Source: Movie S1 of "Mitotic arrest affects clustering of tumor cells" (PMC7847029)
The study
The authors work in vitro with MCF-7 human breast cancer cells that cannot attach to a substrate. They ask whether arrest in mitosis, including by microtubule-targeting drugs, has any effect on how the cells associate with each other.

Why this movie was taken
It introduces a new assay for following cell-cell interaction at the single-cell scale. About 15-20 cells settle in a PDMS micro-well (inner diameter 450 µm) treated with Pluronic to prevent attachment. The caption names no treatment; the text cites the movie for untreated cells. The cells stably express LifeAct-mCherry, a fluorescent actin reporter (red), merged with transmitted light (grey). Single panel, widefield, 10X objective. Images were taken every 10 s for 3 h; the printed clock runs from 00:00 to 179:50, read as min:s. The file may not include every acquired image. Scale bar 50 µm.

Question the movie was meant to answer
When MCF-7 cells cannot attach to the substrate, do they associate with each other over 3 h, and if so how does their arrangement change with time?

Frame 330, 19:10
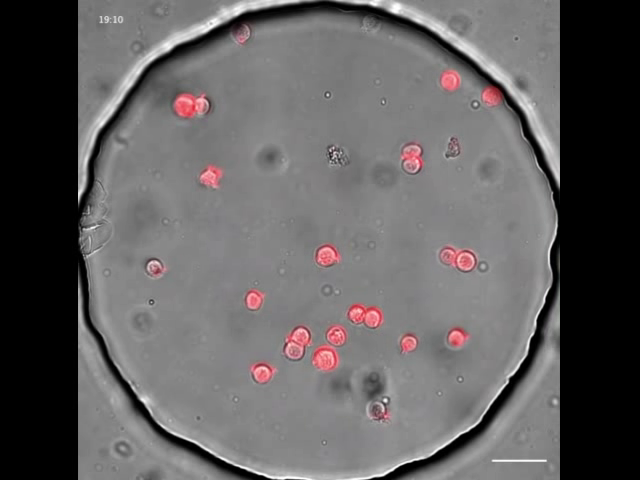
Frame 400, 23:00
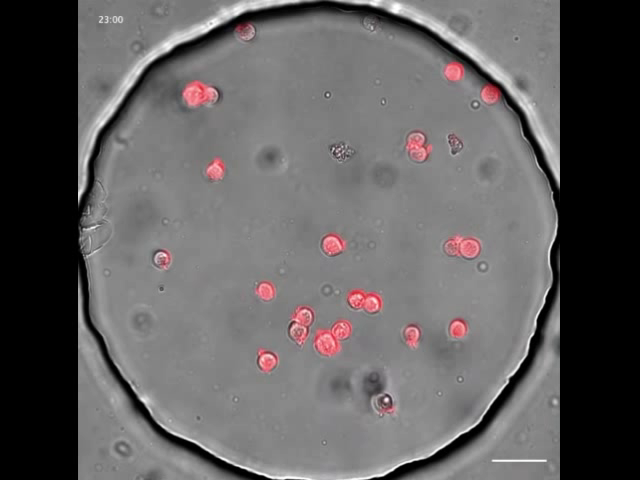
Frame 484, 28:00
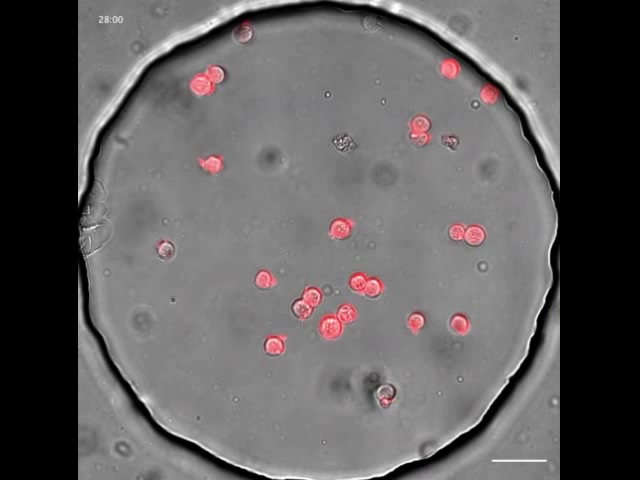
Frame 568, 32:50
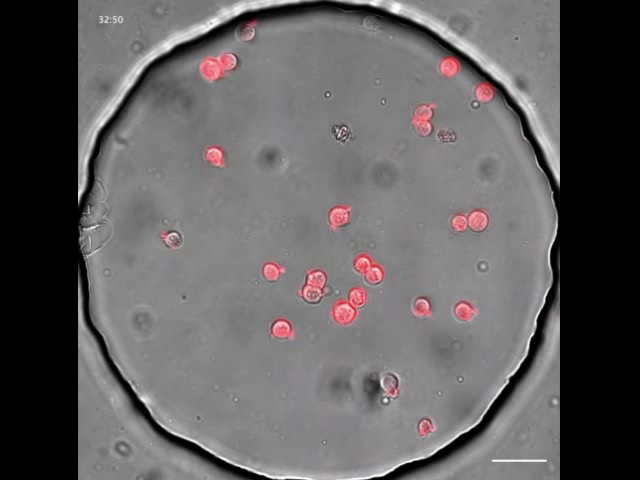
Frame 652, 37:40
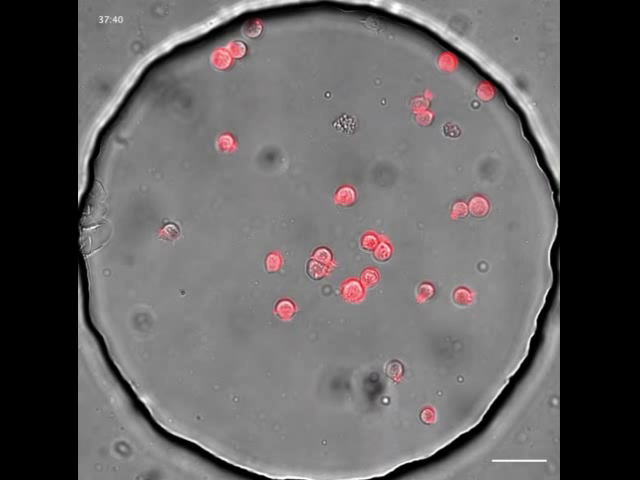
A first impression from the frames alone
A contact made about 44 min before division, possibly with an already mitotic cell, survives cytokinesis and stays small. Seen: around 16:50-19:10 the smaller cell's LifeAct-positive projection reaches the larger partner. That partner stays round and largely free of projections until it is replaced by two smaller cells at about 61-62 min. Spacing stays near 17-18 µm with round outlines, and the daughters and old partner still touch afterwards. Established: cells round up and stiffen in mitosis, which can last tens of minutes. Inference: the partner may already have been in or near mitosis when caught. If so, a mitotic cell can be a passive target that adheres without flattening its junction while the interphase cell does the reaching. This bears directly on the study's question about mitotic arrest, yet it occurs in a movie with no stated drug.

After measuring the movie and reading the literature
Floating cell divides while held by a neighbour
In one untreated well, a small cancer cell with an actin-rich projection joined a larger round cell and stayed attached for about 42 minutes until the large cell divided, then kept touching the daughters; the movie cannot show whether the large cell was already in mitosis when the contact formed.

Stage at contact could not be tested: there is no chromosome marker, and both image-based substitutes failed. Everything below rests on one pair in one well.

The event itself is real. A small cell with moving actin projections lies beside a larger, smooth, round cell. By 14-17 min its actin halo is mostly on the facing side (57 against 13), although in the first five minutes it was not. A red bridge appears at about 17 min, and spacing drops from about 25 to 18 pixels in three minutes. For the next 40 minutes the spacing varies by only 1.8 pixels while the pair turns by 74 degrees. All 45 pairings of other separate objects varied by at least 12 pixels, so common drift is a poor explanation and attachment a good one. At about 61 min the large cell becomes two smaller cells, and the three still touch in all sampled frames about 40 min later. The contact therefore survived this division.

The proposed meaning is that the large cell was already mitotic and hence a passive target with a small junction. I cannot confirm or exclude the first part. A dark crescent in the red signal fades at 21-28 min and resembles loss of a nucleus, but follows clipping and transmitted light. The outline gets slightly smoother after 21 min, which leans weakly towards entry after contact. Roundness is no guide: another cell was as smooth for an hour without dividing, and actin-inhibited cells are round too.

The other two parts are not supported. A small junction is also seen in a pair of protruding cells, in another pair late on, and in the trio after division; only one comparison pair is clearly flatter. Both cells moved towards each other during closure, but other cells' movements were scattered enough that who moved is unresolved. Neither pulling nor passivity is shown.

The source paper reports that metaphase-blocked MCF-7 cells lack protrusions, begin to aggregate and fail to compact, but I found no mention of this division. The nearest outside work, PMC10104879, shows that mitotic cells, MCF-7 included, bond to interphase cells and strengthen the bond faster. What is left as new is a single undrugged, free-floating example followed from contact through division. It illustrates known behaviour; the idea that arrested cells cluster loosely for want of reach rather than adhesion stays a hypothesis. A chromosome marker in the same wells, with many mixed pairs scored, would test it.

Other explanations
1. Partner already mitotic at contact. For: round, smooth, no projections before contact. Against: contour slightly rougher before 21 min (0.32-0.47 against 0.21-0.29 px), a weak sign confounded by focus and clipping. About 0.35. 
2. A small contact is common among young contacts between floating cells, whatever the stage. For: pair D, both members protruding before meeting, has spacing/radii about 1.0-1.13; the trio after division 0.93-1.06; pair A 0.94-0.96 in its later frames. Against: pair B is flatter (0.71-0.89). So 1 of 3 comparison pairs flattens clearly; contact age is unknown for A and B and several fits are poor. About 0.6; compatible with rival 1. 
3. Shared drift without adhesion. For: all cells drift towards the wall. Against: range 1.8 px against at least 12.1 px in 45 of 45 separate pairings, through a 74 degree turn. About 0.03. 
4. Two stacked cells coming apart, not a division. For: the daughters first appear partly overlapped. Against: one round outline for an hour becomes two smaller bodies within 1-3 min. About 0.04.

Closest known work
PMC10104879 (opened), nearest: force spectroscopy shows mitotic HeLa, MDCK and MCF-7 cells adhere to interphase cells and strengthen faster, using cadherin and β1 integrin. Same: round mitotic cell bonding to an interphase cell, same line. Differs: drug-arrested cells, contact imposed by a cantilever, up to 360 s. 
PMC7847029 (source, opened): metaphase-blocked MCF-7 cells lack protrusions and cluster loosely. Differs: whole drug-treated populations, no division followed. 
PMC5505699 (opened): epithelial cells can keep contacts through mitosis, and MCF-7 cells can be internalised at division. Differs: adherent culture; no internalisation seen here. 
PMC8074759 and PMC10483614 (openings only): protrusions bring floating or 3D tumour cells together; no cell-cycle stage in what I saw. 
Left as new: one undrugged, free-floating example followed from first contact through division.

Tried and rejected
Nuclear shadow in LifeAct as a clock: tied to red clipping and transmitted light; rejected. 
Smooth contour as a mitosis marker: an undivided control cell is as smooth; rejected. 
Swelling: tracked radius 8.8 to 9.5 px, dark ring 10.0 to 11.0 px, but focus and brightness change; not used. 
Small junction as mitotic: similar in pair D, late pair A and the post-division trio; flatter in pair B. Fits were unreliable early in A, late in B and at times in D. 
Passive target: raw axial moves during closure were 4.4 px (large) and 3.9 px (small) towards each other, but 12 other blobs moved -7.8 to +2.7 px on that axis. Who moved cannot be resolved, so neither pulling nor passivity is shown. 
Away-side projections after contact: seen from about 36 min in images, but the halo measurement never shows a stable away bias (toward 42-56, away 10-41), partly because the toward sector includes the partner; not claimed.

